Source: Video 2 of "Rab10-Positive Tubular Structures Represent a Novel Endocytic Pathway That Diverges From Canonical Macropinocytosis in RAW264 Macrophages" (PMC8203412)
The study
The authors use light to switch a photoactivatable Rac1 (PA-Rac1) on and off in living RAW264 mouse macrophages. Rac1 drives the surface ruffling that begins macropinocytosis, the uptake of fluid by large cups of plasma membrane. They ask how the small GTPase Rab10 behaves in this process.

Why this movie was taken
It is part of the basic description of Rab10 during repeated PA-Rac1 ON-OFF cycles. The cells express PA-Rac1 (not shown) and EGFP-Rab10 (green, showing where Rab10 is). It is a single-panel confocal time-lapse with no drug treatment mentioned. The 488 nm light used to image EGFP also activates PA-Rac1, so each exposure is a brief activation; the text gives 15 s intervals for this kind of experiment, but does not state the interval for this file. Playback is ×80 real speed. No clock is printed. Scale bar 10 µm.

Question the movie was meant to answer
Where is EGFP-Rab10 in the cell during PA-Rac1 cycling, and how do the labelled structures change in shape, position and brightness over time?

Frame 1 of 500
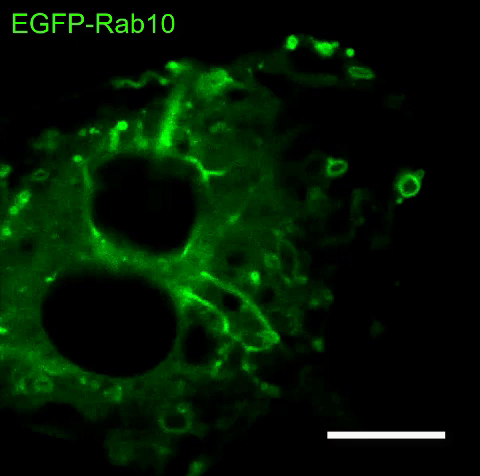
This RAW264 macrophage takes up fluid by raising actin-driven ruffles that curve into cups and can close as macropinosomes. Active Rac1 builds the ruffles; in earlier work on the same cell type, cups piled up while Rac1 stayed on and closed and matured only after it was switched off [PMC4179697], so ON-OFF cycling tests both steps. Rab10 cycles between a GTP-bound, membrane-attached form and a GDP-bound form that GDI can hold in the cytosol. EGFP-Rab10 should therefore show which membranes recruit it, though not directly whether it is active.

Rab10 already occupies several compartments. A diffuse pool fills the cytoplasm but is excluded from two smooth ovals about 9–12 µm across, probably nuclei of a binucleate cell, though giant vacuoles are not ruled out by this marker alone. The strongest label is a broad band about 5 µm long abutting the upper oval, perhaps packed membrane or a folded sheet. Toward the thin margin, Rab10 outlines rings about 2 µm wide, consistent with cups or macropinosomes cut in cross-section. Deeper in, it coats long, narrow profiles, some reaching about 8 µm from beside the nuclei toward the periphery, plus a short branched one at the nuclear edge. These look like membrane tubules, but one confocal plane could also show folded sheets edge-on. Such elaborate structures suggest membrane traffic was under way before this frame, through earlier illumination or basal activity; a single frame cannot separate these.

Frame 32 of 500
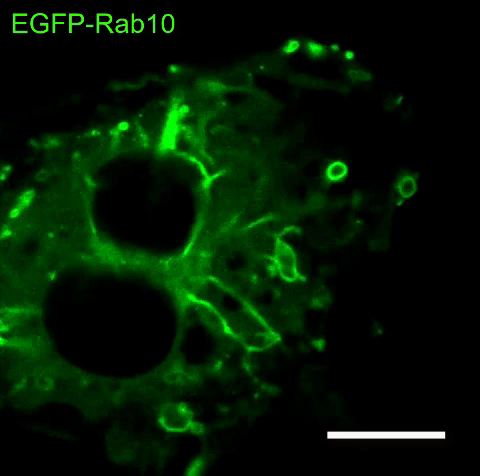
Rab10 is accumulating on selected membranes rather than rising everywhere. Near the thin margin, an irregular compartment about 2 µm wide with a side knob brightens and rounds into a smooth ring, while the ring farther out dims. The rounding fits a cup or new macropinosome relaxing as ruffle actin loosens, but without a fluid marker, closure cannot be told.

Deeper in, a barely outlined compartment gains a strong Rab10 rim from about frame 17 and then carries a curved extension, so Rab10 seems to mark both a vacuole-like body and the tubule joined to it. A thin straight profile appears beside it, and Rab10 also strengthens on the ring at the cell's lower edge and on the branched perinuclear profile. Recruitment from the cytosol, or delivery by fusing vesicles, could explain these gains; membrane moving into the focal plane could contribute. The long paired profiles barely move, so they are relatively stable over this interval.

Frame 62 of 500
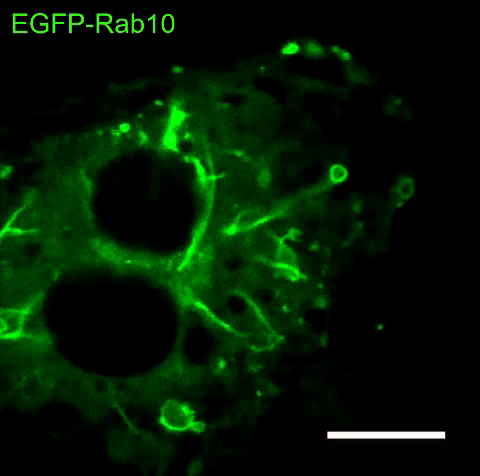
Rab10 membranes are now being drawn into long tubules, one of which links a peripheral ring to the cell interior. The ring that rounded up earlier stays near the margin while a faint strand appears at its inner side around frame 42, becomes traceable inward, and by frame 62 lines up with the straight profile already lying deeper. Together they span about 10 µm and end in a bright fork. The tubule probably extended inward along a microtubule under motor pulling, or joined the older profile; Rab10 loading onto an existing tubule, or a focal shift, would look similar. The ring shrinks slightly, as if giving membrane to the tubule, but whether their lumens connect is unresolved.

A second Rab10 strand lengthens around the upper nucleus-like oval, and the vacuole-like body loses its open outline as a straight strand crosses it and its extension branches. The paired profiles partly dim and retract or leave focus, so their earlier stability was temporary.

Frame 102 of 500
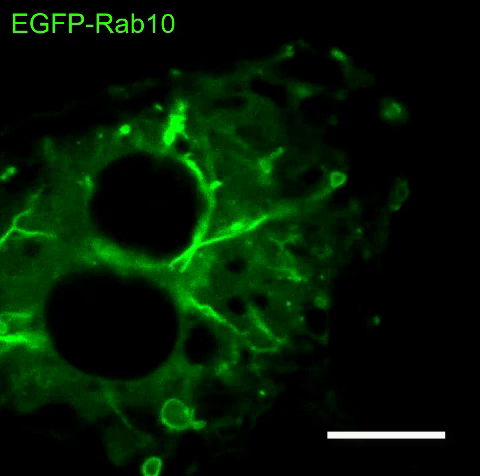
The ring-linked tubule keeps growing inward, which favours real extension over a focal shift. Its inner end advances about 5 µm, with a thin strand running past the bright fork, which stays nearly in place. By frame 89 it reaches the long Rab10 strand bordering the upper nucleus-like oval, and by frame 102 it protrudes beyond it, so ring and tubule now span about 16 µm. The X-shaped overlap suggests crossing, though fusion or contact cannot be excluded. Minus-end motors such as dynein, pulling along microtubules that converge near the nucleus, would probably produce this path. The ring meanwhile shrinks and becomes angular, as expected if the tubule draws off its membrane and puts it under tension.

Rab10 membranes elsewhere diverge. The tubulated vacuole-like body dims and breaks into faint fragments, probably through Rab10 release, fission or loss of focus, and the outermost ring fades. A small compartment right of the upper oval sprouts a side arm, and a new ring appears at the lower edge.

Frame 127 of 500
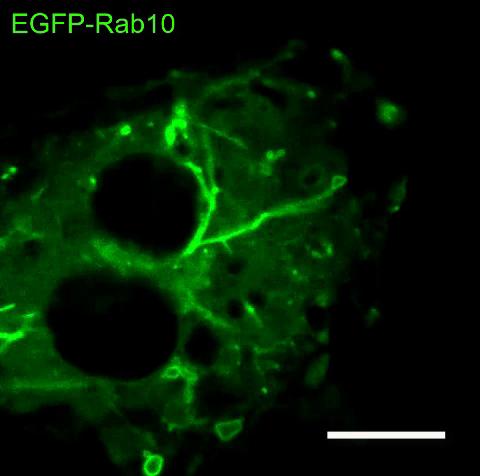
The lower Rab10 vacuole is losing its label while a tubular structure beside it gains it. The ring below the lower nucleus-like oval, nearly 3 µm wide, dims steadily but keeps its width through frame 122, and its outline is almost lost by frame 127. Meanwhile a lumpy strand gains Rab10 on its knobbed side and by frame 117 reaches the oval's edge, ending in a small ring. Because the vacuole does not shrink as it fades, draining of its membrane into the strand is not supported; Rab10 leaving the vacuole's membrane, or the vacuole slipping out of the plane, fits better. An angular compartment about 2 µm wide nearby gains a Rab10 rim from about frame 107, so loading and loss run side by side.

At the upper oval, the two ends of the X merge by frame 112 into one tip, which by frame 127 sits about 1.5 µm farther back. This favours tubules bundling or joining over the simple crossing suggested earlier. The ring-linked tubule's fork resolves into one sharper strand, and a short side branch sprouts near its inner end, as its ring flattens into a small triangle, consistent with continued membrane withdrawal.

Elsewhere, the side-armed compartment separates into puncta, probably by fission, and a branched profile away from the ovals fades as new straight strands appear.

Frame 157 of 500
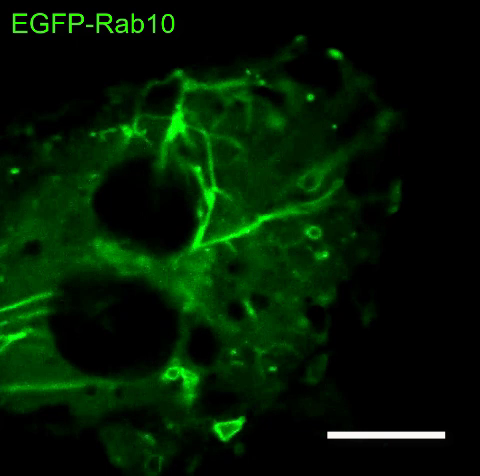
The peripheral Rab10 ring is now fully absorbed into its tubule. Its triangle narrows to a knob by frame 142 and to a tapered end by frame 157, while the tubule stays in focus, so conversion of vacuole or cup membrane into tubule is more likely than focal loss. Because a tubule holds little fluid per membrane area, the contents had to leave; they could have escaped through an unsealed cup or, if it was closed, by ion-driven water efflux. This movie cannot separate these.

The faint neighbouring ring gains Rab10 and becomes teardrop-shaped as a broad band, several micrometres long, links it toward the margin, perhaps a folded ruffle or sheet. A ring just over 1 µm wide brightens nearby, and the angular compartment at the lower edge keeps loading. The lower-edge ring does the opposite: its rim signal falls step by step to about a quarter over the interval while its round outline stays in view. Gradual Rab10 release explains this better than a sudden loss of focus, and shows that a compartment can shed its Rab10 without being drawn into a tubule.

Above the upper oval, blobs reorganise into a pointed hub with thin branching strands, and parallel straight strands lengthen to the lower oval, so tubulation is widespread.

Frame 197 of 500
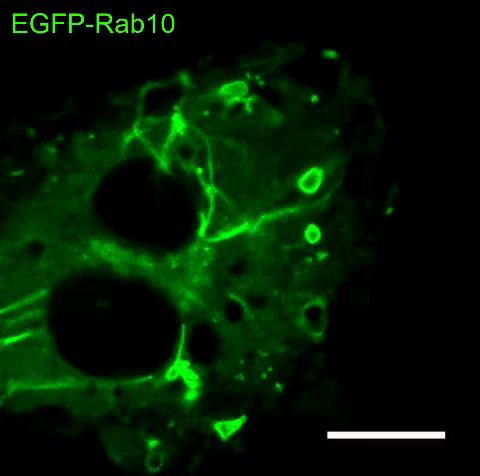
Rab10 is loading onto a second wave of rounded compartments while the older tubules reorganise. The teardrop ring near the margin, about 2 µm wide, gains a thick, bright rim from frame 170 onward as the broad band linking it outward fades. A cup separating from a subsiding ruffle would explain this, though closure remains unproven. Its size barely changes, so brightening probably reflects Rab10 recruitment or vesicle delivery rather than membrane compaction. The smaller neighbour also brightens and holds its outer width at about 1 µm; its lumen looks fainter only because the bright rim blurs into it, so this too is loading rather than shrinkage. Several unlabelled vacuoles stay dark, so loading is selective; one at the margin gains a faint rim.

At the upper margin, a linear Rab10 band gives way to a 2.5 µm oval compartment with a branched strand beneath it, perhaps a sheet reshaping or a compartment entering focus. The absorbed ring's tubule loses Rab10 from its outer end and sprouts a short side branch that vanishes by frame 177. A thin tubule extends about 3.5 µm from the knobbed cluster along the lower oval by frame 197, so tubulation continues.

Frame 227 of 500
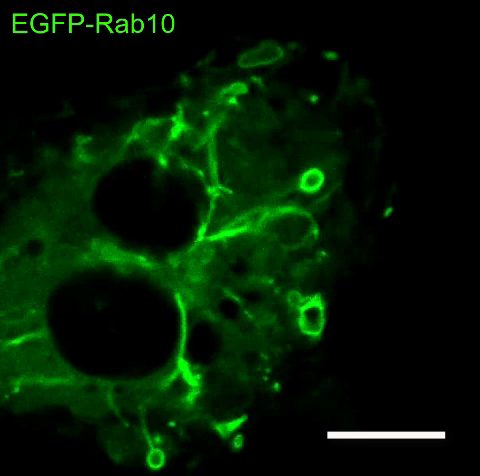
Rab10 membranes are repeating the sequence of rim loading followed by tubulation at several sites, but one compartment collapses abruptly. The 1 µm ring near the margin still has a dimmer lumen at frame 212. By frame 217, the next distinct image, an irregular patch replaces it and a curved strand already runs from it to the old tubule, and by frame 222 the two form a loop about 4 µm across. The loop encloses cytosol-like signal rather than a dark lumen, so it is probably a bent tubule or sheet edge, not a new vacuole. Rapid tubulation of the small compartment, or its fusion with the tubule, would explain this, though unseen membrane entering focus could too.

The faintly rimmed marginal vacuole now loads Rab10 strongly and carries a small side ring, either budding or docking. The lower-edge ring also regains Rab10 and bears an inward strand about 4 µm long, while a new oval gains a rim at the upper margin. The earlier upper oval narrows as a tubule grows inward from it by frame 207 and meets the older strand beside the upper nucleus-like oval by frame 217; that strand then thickens, as if receiving its membrane. The tubule along the lower nucleus-like oval reaches about 6 µm by frame 217 and then stops advancing.

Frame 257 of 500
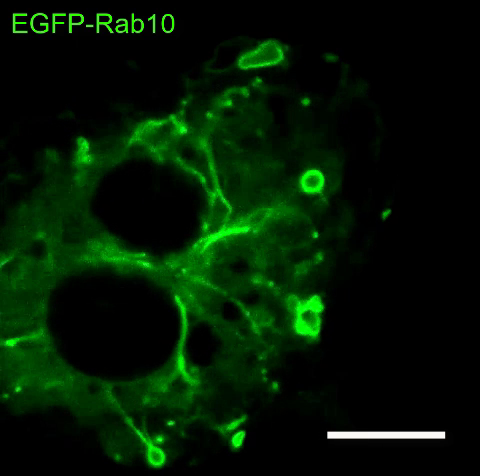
Rab10 compartments are again feeding tubules, and the lower-edge ring sends out two in succession. Its first inward strand bends toward the knobbed cluster, meets it by frame 242 and then dims. At frame 247 a second tubule, under 2 µm long, leaves the ring on a different heading; it reaches about 3 µm at frame 252 and 6 µm at frame 257, ending at the lower nucleus-like oval's edge where an older strand had lain. This ordered advance of the tip fits motor pulling, probably along a track the older strand had used; a strand swinging into focus is less likely.

Beside the upper oval, a short side branch bends and lengthens toward the old tubule, while the thick tubule feeding it thins and the compartment above breaks into arcs and puncta. This suggests membrane is moving down the network. An approximately 8 µm strand also becomes traceable from between the ovals toward the margin.

The loop dims from about frame 242 but its outline and a bright spot on it can still be followed, while Rab10 strengthens on the old tubule's inner part. The marginal vacuole's lumen narrows and its outline becomes lobed, probably crumpling as it loses fluid, and the angular lower compartment narrows toward a strand. The round ring above the vacuole stays about 2 µm wide with a strong rim and shows only a short, faint spur, so Rab10 loading does not immediately trigger lasting tubulation.

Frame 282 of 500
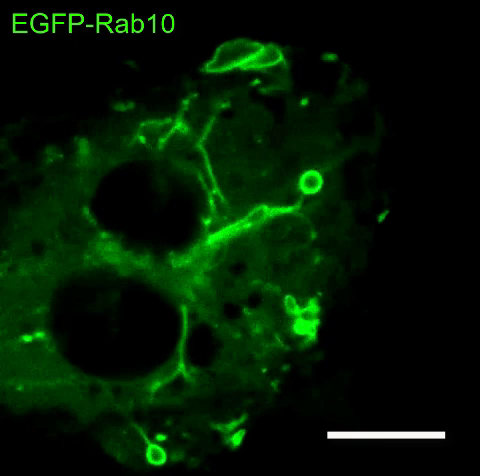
The old Rab10 tubule now reaches the stable 2 µm ring near the margin, so this ring, long loaded but without a lasting tubule, may be joining the network. The ring had put out a short spur at frame 272 that was gone by frame 277. From about frame 265, Rab10 strengthens outward along a faint band beyond the tubule, and by frame 282 a sharp strand roughly 9 µm long meets the ring through a thin stalk. The ring has not shrunk, so membrane withdrawal is not yet evident. Many structures sharpen or vanish together between frames 278 and 282, so a focal shift probably exaggerates this last step.

At the upper margin, a faintly outlined 5 µm vacuole beside the oval gradually gains a Rab10 rim, better explained by recruitment. The lobed marginal vacuole collapses into a dense mass while its side ring stays open, consistent with continued fluid loss. The cluster at the foot of the lower oval's tubule shows a branch about 3 µm long. The lower ring's two strands are both in view at frame 272, but by frame 277 only a stub remains, about 2.5 µm long at frame 282, through fission, retraction or focal loss; those links were therefore temporary.

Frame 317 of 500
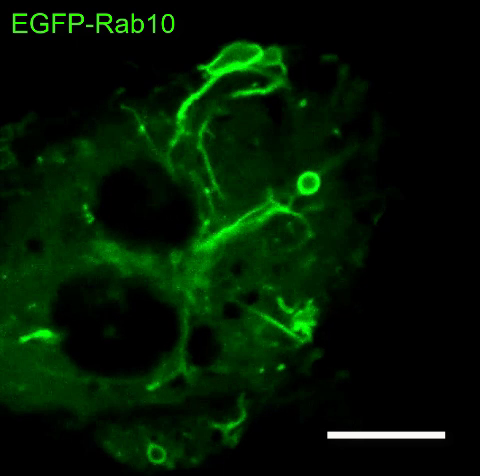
The large Rab10 vacuole at the upper margin is now feeding a tubule, so this compartment too has moved from rim loading to tubulation. At frame 288 a gap separates it from the perinuclear hub. By frame 294 a thin strand bridges them, and by frame 317 it is a thick, strongly labelled track about 7 µm long. The abrupt start could be end-to-end joining or a small focal shift, since faint signal appears inside both ovals at the same time. The later steady strengthening fits membrane flow or Rab10 recruitment. The vacuole's smaller partner shrinks as a strand beneath it lengthens, probably drawing off its membrane. The hub's left arm gives way to a thin strand extending to the upper oval.

At the collapsed marginal vacuole, the side ring flattens and a straight strand about 6 µm long emerges by frame 317, suggesting that crumpled membrane can still tubulate. The lower-edge ring loses its strand and dims, yet stays round. The stable 2 µm ring remains unshrunk beside its tubule, so apparent contact has not led to visible membrane withdrawal.

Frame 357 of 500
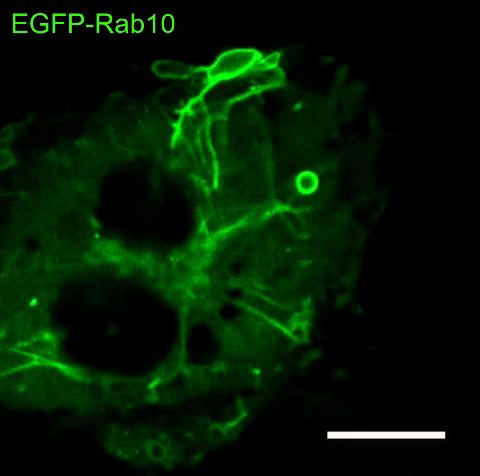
Rab10 tubulation is branching: the upper vacuole's thick tubule sends a new side arm inward. It is a stub at frame 332, still under 3 µm at frame 337, reaches about 7 µm by frame 350, then stalls. It runs beside an older strand, so motors probably pull it along the same microtubule bundle. Meanwhile the parent tubule loses its thin link toward the upper oval and becomes spiky. The vacuole barely shrinks, plausibly because a narrow tubule needs little membrane. A neighbouring elongated compartment gradually gains a Rab10 rim, extending the loading-first pattern.

At the old tubule's fork, a short spur lengthens in the opposite direction, toward the upper margin, reaching about 4 µm by frame 350 and fainter but longer by frame 357. This might reflect kinesin-driven pulling. The old tubule thins, and the stalk joining it to the 2 µm ring loses much of its Rab10 but is still traceable at frame 357. The ring is still round and unshrunk, so a long-lasting contact has not been enough to draw off visible membrane.

Beside the lower oval, a compact profile gives way to crossing strands, while the collapsed marginal mass dims as a second strand appears, consistent with membrane withdrawal.

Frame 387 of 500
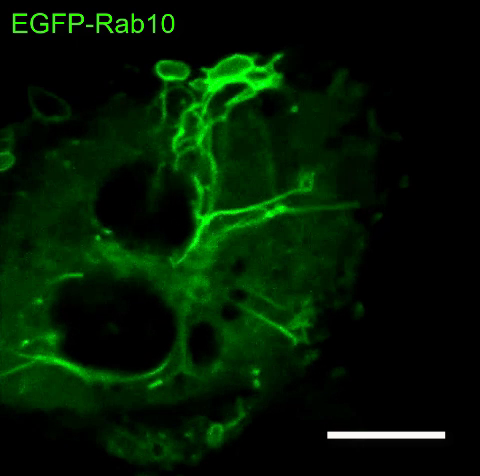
The long-stable 2 µm ring now feeds a thick tubule, showing that strong Rab10 loading can precede full tubulation by well over 100 frames and probably needs a separate trigger, such as motor engagement. At frame 362 the ring is still round and its thin stalk has faded. At frame 367 a strongly labelled tubule about 2 µm long leaves the ring where the stalk had been, reaches about 5 µm at frame 372, and by frame 377 meets the strand beside the upper oval, about 8 µm away. It follows a faint strand already visible at frame 362, so it probably uses an existing track. The ring shrinks from 2.1 to about 1.4 µm by frame 382 and becomes a dim, angular end, consistent with membrane withdrawal under tension. Fusion at the junction is unproven, and the perinuclear strand brightened before the tubule arrived, so it has another Rab10 source.

The old tubule extends outward to about 7 µm beyond its fork, perhaps kinesin-driven. The upper vacuole crumples while its spiky tubule becomes a mesh, and its elongated neighbour rounds up, separates and drops a 3 µm strand. Another tubule curves along the lower oval, while a faint rim appears on a new marginal vacuole.

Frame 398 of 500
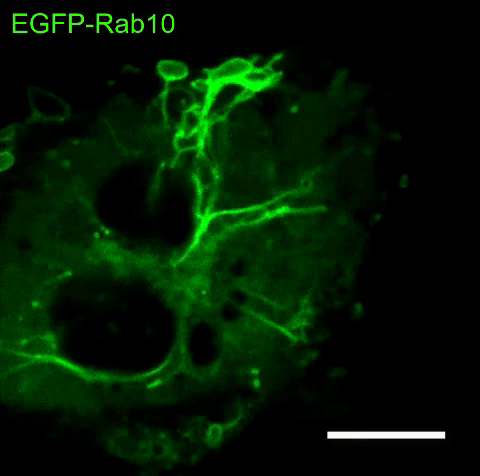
The upper Rab10 vacuole appears to be passing membrane into its mesh, while the old tubule's outward extension collapses. Between frames 389 and 393 the mesh's inner arm thickens into a broad, strongly labelled band, and by frame 398 the band reaches farther inward as the vacuole flattens slightly. Membrane flow or bundling of neighbouring tubules would explain this; Rab10 recruitment alone would not easily account for the flattening. Below the band, the strand toward the upper oval becomes thin and uneven, so that link may be weakening.

The old tubule keeps its length beyond the fork until frame 393, then shortens from about 6 to 3.5 µm by frame 398. The remaining stretch brightens, favouring recoil after motor detachment or microtubule loss, though fission or focal loss of the tip is possible.

The tubulated 2 µm ring dims and shrinks to about 1 µm, as if nearing absorption, with a faint strand on its outer side. The elongated compartment's lumen narrows while its strand persists.

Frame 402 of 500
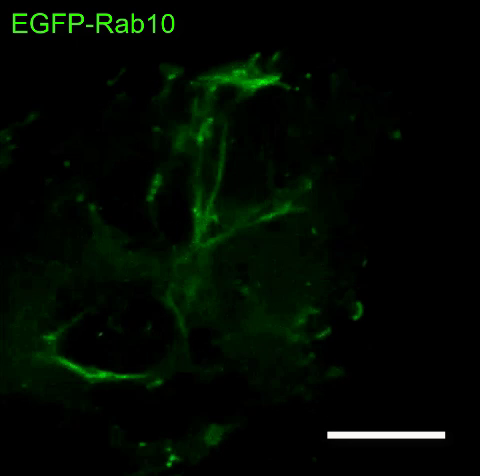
The Rab10 network is probably being sampled at a different depth rather than dismantled. Release from membranes should have raised the cytosolic pool, yet cytosol and membranes dim together within four frames, too abruptly for gradual bleaching. Focal drift, or the cell shifting or contracting through the plane, fits better. The disappearances therefore cannot count as fission, absorption or Rab10 release, and the near-absorbed ring's fate is unresolved.

What stays visible shows how the network is arranged in depth. Rab10 still marks the strand hugging the lower nucleus-like oval, part of the old tubule, and strands converging beside the upper oval, including one about 10 µm long. This convergence fits tubules following microtubules toward a shared perinuclear region. The upper vacuole becomes a flat, streaked band about 7 µm long and its elongated neighbour a filled patch, as expected if their walls are now cut tangentially, although real collapse is possible. Short Rab10 arcs at the margin could be ruffle or cup edges.

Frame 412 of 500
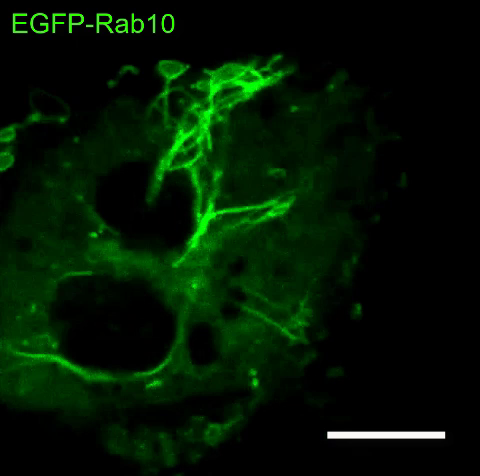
The Rab10 network survived the apparent dimming: by frame 412 tubules, cytosol and the dark outlines of both nucleus-like ovals return together after little change from frames 402 to 407. That joint recovery supports a temporary shift in focal depth and argues against mass Rab10 release.

One change is more local. The strand over the upper oval is about 2.5 µm long through frame 404, then becomes traceable for about 6 µm at frame 407 while neighbouring strands barely change. Its inner tip stays put and the gap toward the mesh fills, so this looks like Rab10 or membrane filling an existing link, or the tubule tilting into focus, rather than inward growth. By frame 412 it is an arm of the dense mesh below the upper vacuole.

The vacuole is still an enclosed compartment, so it had not fully collapsed, while its neighbour trails a branched strand. Along the lower oval, Rab10 marks a continuous track of roughly 17 µm, probably joined tubules. Several vacuoles remain unlabelled, so recruitment is still selective.

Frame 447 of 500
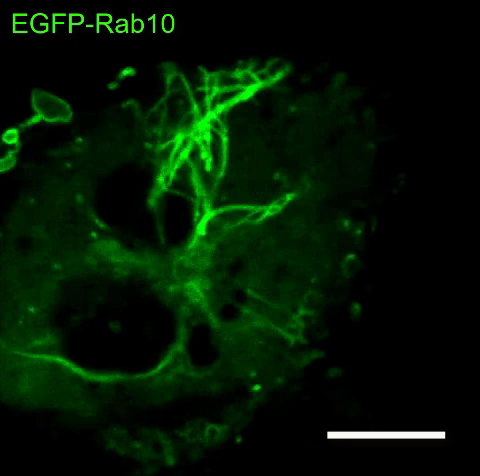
The upper Rab10 vacuole is now being converted into tubules. It is still a flattened compartment at frame 435, then breaks into a lattice of strands by frame 447. Cytosol and the neighbouring fork stay in view, so real collapse is more likely here than in the earlier focal dip. Its stalked neighbour sends a second strand toward the hub between frames 418 and 424 and shrinks to a faint knob, as if its membrane is being drawn off.

The hub converts incoming strands into a spray of inward tubules. One curved tubule emerges around frame 429, lengthens steadily, and by frame 447 spans about 6 µm to the strand beside the upper oval. This progressive inward growth fits motor pulling along microtubules; whether it fuses there is unresolved. Thin strands also cross the upper oval, probably over a nucleus or in its folds.

Meanwhile, the faintly rimmed marginal vacuole, about 3 µm long, loads Rab10 strongly without shrinking, so recruitment to new compartments continues as older ones are consumed.

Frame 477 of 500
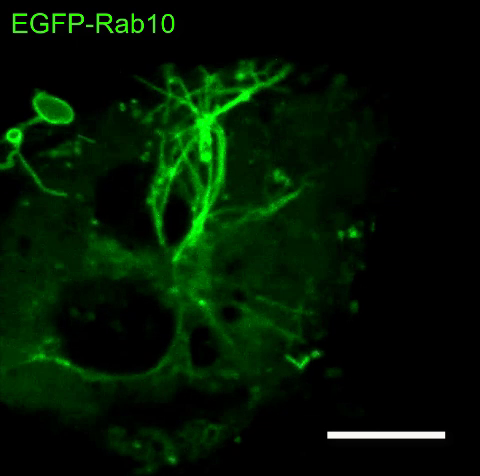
Rab10 tubules are starting from new sources at the margin while the existing hub pushes its membrane deeper. Near the 3 µm marginal vacuole, a strand emerges below a small ring by about frame 457, grows steadily inward and bends near its tip, reaching about 6 µm. This progressive path fits motor pulling along a curved microtubule, or a switch between tracks. The ring stays round, but the adjacent flattened compartment narrows to a wavy strand, so it may be the membrane source. The vacuole itself loads more Rab10 and rounds up, with no shrinkage yet.

At the upper margin, paired blobs stretch into a beaded strand by frame 462, and a bead shifts toward the hub before a straight tubule remains, as if membrane were flowing inward. The upper vacuole stays a lattice, supporting its conversion into tubules. From the hub, strands thicken and bundle, and the tip beside the upper oval advances about 3 µm. The old fork and lower-oval track dim, through Rab10 release, membrane redistribution or focal loss.

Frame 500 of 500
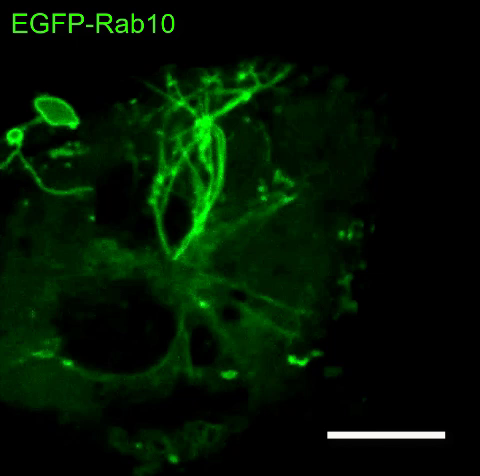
Rab10 tubules are converging on one perinuclear point while the marginal tubule lengthens along its bent path. A strand crossing the upper nucleus-like oval extends just over 1 µm and by frame 485 meets the tip of the main bundle, where the two stay together. A shared microtubule-organising region could gather them; fusion is unproven. The marginal tubule grows from about 6 to 8 µm, with each step shorter than the last, and has almost stopped at the oval's edge by frame 497, perhaps because the nucleus blocks it or its track ends. The wavy strand beside its ring straightens, as if under tension.

The loaded marginal vacuole becomes pointed and gains a Rab10 knob by frame 500, either a nascent tubule or a docked compartment. The hub's rounded inner profile tapers, consistent with membrane withdrawal, while the old fork's track blurs and loses Rab10.

Across the movie, Rab10 repeatedly loads onto selected rounded compartments. Many later tubulate, but some shed their Rab10 while keeping their size. Without visible ON-OFF timing, these steps cannot be assigned to Rac1 phases.

